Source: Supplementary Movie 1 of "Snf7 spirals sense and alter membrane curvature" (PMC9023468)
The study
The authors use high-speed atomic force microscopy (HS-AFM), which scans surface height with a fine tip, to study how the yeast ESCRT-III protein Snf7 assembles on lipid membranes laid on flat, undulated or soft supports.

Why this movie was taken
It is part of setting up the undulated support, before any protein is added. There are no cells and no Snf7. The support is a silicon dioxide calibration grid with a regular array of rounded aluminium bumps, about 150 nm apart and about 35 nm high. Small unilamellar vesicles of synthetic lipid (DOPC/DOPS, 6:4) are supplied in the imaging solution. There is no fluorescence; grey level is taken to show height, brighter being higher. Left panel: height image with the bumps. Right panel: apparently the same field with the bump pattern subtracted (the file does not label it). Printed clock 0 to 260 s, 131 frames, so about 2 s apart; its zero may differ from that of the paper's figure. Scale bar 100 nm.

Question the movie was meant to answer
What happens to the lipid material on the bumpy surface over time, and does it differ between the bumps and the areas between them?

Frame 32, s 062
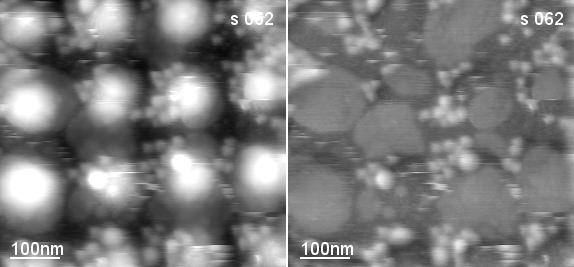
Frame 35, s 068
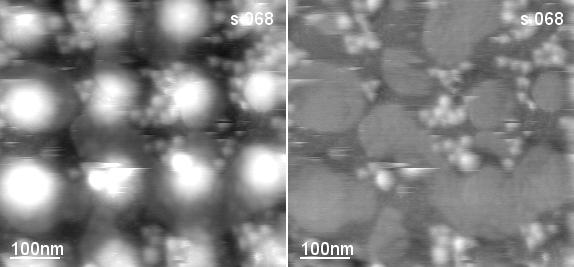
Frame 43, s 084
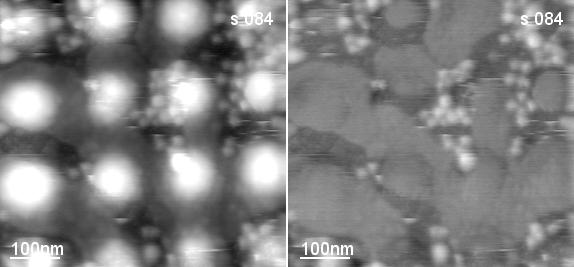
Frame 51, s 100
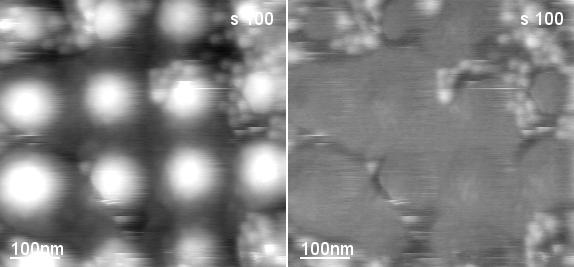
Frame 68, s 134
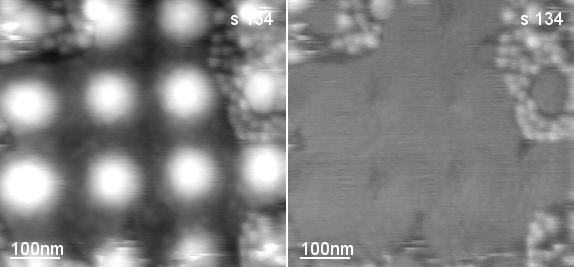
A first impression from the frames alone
Bilayer edges stop at a narrow, nearly even gap and stay apart for tens of seconds before fusing. Seen: patches grow to within a narrow gap (near the resolution limit, about 10 nm by eye) and stay separate for about 30 s at one site and about 60 s at the seam. The valley sheet has no free round outline on that side; its edge runs parallel to the curved edge of its neighbour. Once bridged, each gap disappears within a few frames. Known: exposed bilayer edge is costly, so contacting fluid patches should fuse quickly. Inference: something holds the edges apart, such as repulsion between DOPS-rich edges, pinning on the support, or lack of the small amount of lipid needed to bridge. The edge-to-edge barrier, rather than spreading, may then set the final closure time. The notes mention the boundaries but attribute the wait mainly to lipid supply.

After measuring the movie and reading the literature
Some neighbouring membrane patches wait before joining
As a lipid membrane forms on a surface, most neighbouring flat patches join within a few seconds of coming close, but a minority stay apart across a gap about 10 nanometres wide for 30 to 60 seconds, for reasons the movies cannot settle.

Vesicles bursting on a surface leave flat bilayer patches with exposed, costly edges, so touching patches should join. The first reader saw three places where they did not do so promptly.

The three places are real. A dark groove separates the second-row first sheet from the valley sheet in every frame from 48 to 82 s. A second gap lasts about 30 s and the top-left seam about 60 s. All appear in the raw height panel, so background subtraction did not make them.

Three limits matter. First, waiting is not typical: of 21 lasting mergers counted in the main movie, 16 showed a narrow gap for 4 s or less, or none. The count undercounts waits (16 s against 36 s for the first gap), so it bounds the claim rather than giving a distribution. Second, the gaps are not even: the first widens from about 10 to 20 nm along its length and the seam narrows in a step. The tip does not reach the floor, so real widths are unknown. Third, only the first gap closed abruptly without narrowing, filling a strip about 83 nm long between two frames; the second faded and the third stepped.

The behaviour recurs in the only other bilayer-formation movie, on soft PDMS without bumps. There too long waits are a minority (8 of 45 to 17 of 54 mergers at 15 s or more, by threshold), although one seam held its place within about 3 nm for 60 s.

The cause is untested. The plainest account is that a patch stops when its lipid is spent; edges facing open ground stand equally still, so stopping near a neighbour is not itself repulsion. A barrier remains possible: once, the gap shifted as one sheet advanced and the other withdrew, but the second was merging elsewhere. A test for narrowing before closure was inconclusive on PDMS, and wide gaps there outlast narrow ones, as filling would predict. Nor do the seams clearly set final closure: vesicle-covered ground stayed open to about 200 s (supplied frames), near the seam's end.

The authors say patches fused within minutes, and Fig. 6b shows the seams without comment; the Supplementary Information adds nothing. The nearest paper opened describes stable gaps of about 100 nm between polymer patches and contrasts them with lipids, which merge spontaneously. What is left is modest: lipid patches usually merge quickly, but some wait up to a minute.

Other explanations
1. A real edge-to-edge barrier (hydration or DOPS charge) as main cause, about 20%. For: A's lack of narrowing, and at frames 34-35 sheet 1's edge advanced 1-1.5 px while the facing edge withdrew 2.5-3 px, so the gap shifted rather than closed. Against: most close pairs merge quickly; the withdrawing sheet was merging elsewhere then; in 150 mM KCl buffer the Debye length is below 1 nm (established knowledge), so charge could act only if the real gap is far narrower than it looks. A barrier predicts no narrowing before closure. On PDMS, gaps followed for 3 or more frames narrowed / widened / stayed in 2/2/4, 4/6/7 and 5/1/5 cases at three thresholds: inconclusive.

2. Pinning on the support alone, about 10%. For: static free edges. Against: A's edges moved 2-6 nm without closing; the outline straightened within one frame of sealing.

3. Tip or processing artefact on touching edges, about 10%. For: sub-step depth, and the faint late stages of B and C could be touching but unfused edges. Against: present in the raw panel, several orientations and a second movie. Tip force may also speed closure, since Methods lowered the set point to improve coverage.

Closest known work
PMC9097520 (opened), nearest: adjacent PEO-PBD polymer patches keep a stable gap of about 100 nm by AFM and merge only after heating to 60 C; the authors propose kinetic prevention by repulsion, possibly hydration, or edges stabilised by curvature. Same: neighbouring edges apart although merging is favourable. Differs: polymer, about tenfold wider, stable; it says lipids, by contrast, merge spontaneously, which agrees with most mergers here. Left as new: some lipid gaps last 30-60 s at nanometre scale.

PMC3588056 (opened in passages): the AFM tip drags DOPC into larger patches on mica; bears on tip effects, no waiting time in the passages read.

PMC11869362 (abstract opening only): bilayer spreading kinetics on curved nanowires versus flat silica; no edge gap in what was read.

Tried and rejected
My earlier wording, that patches wait and then join in one frame, is withdrawn as a general claim: 5 of 21 main-movie mergers waited 8 s or more, and one-frame closure without narrowing holds at 1 of 3 sites. The automatic counts depend on threshold and undercount site A. A supposed enclosed disc in Movie 8 was an ordinary patch border. Radial outlines of the central sheet and second patch were too noisy to separate pushing from relaxation. The PDMS width histogram is pixel-limited and used 2.8 rather than about 3.2 nm/px, so its peak is not evidence of a preferred gap. On PDMS, wide gaps outlast narrow ones overall (frame 16 start: 59% against 35% still dark 30 s later), as filling by lipid would predict.

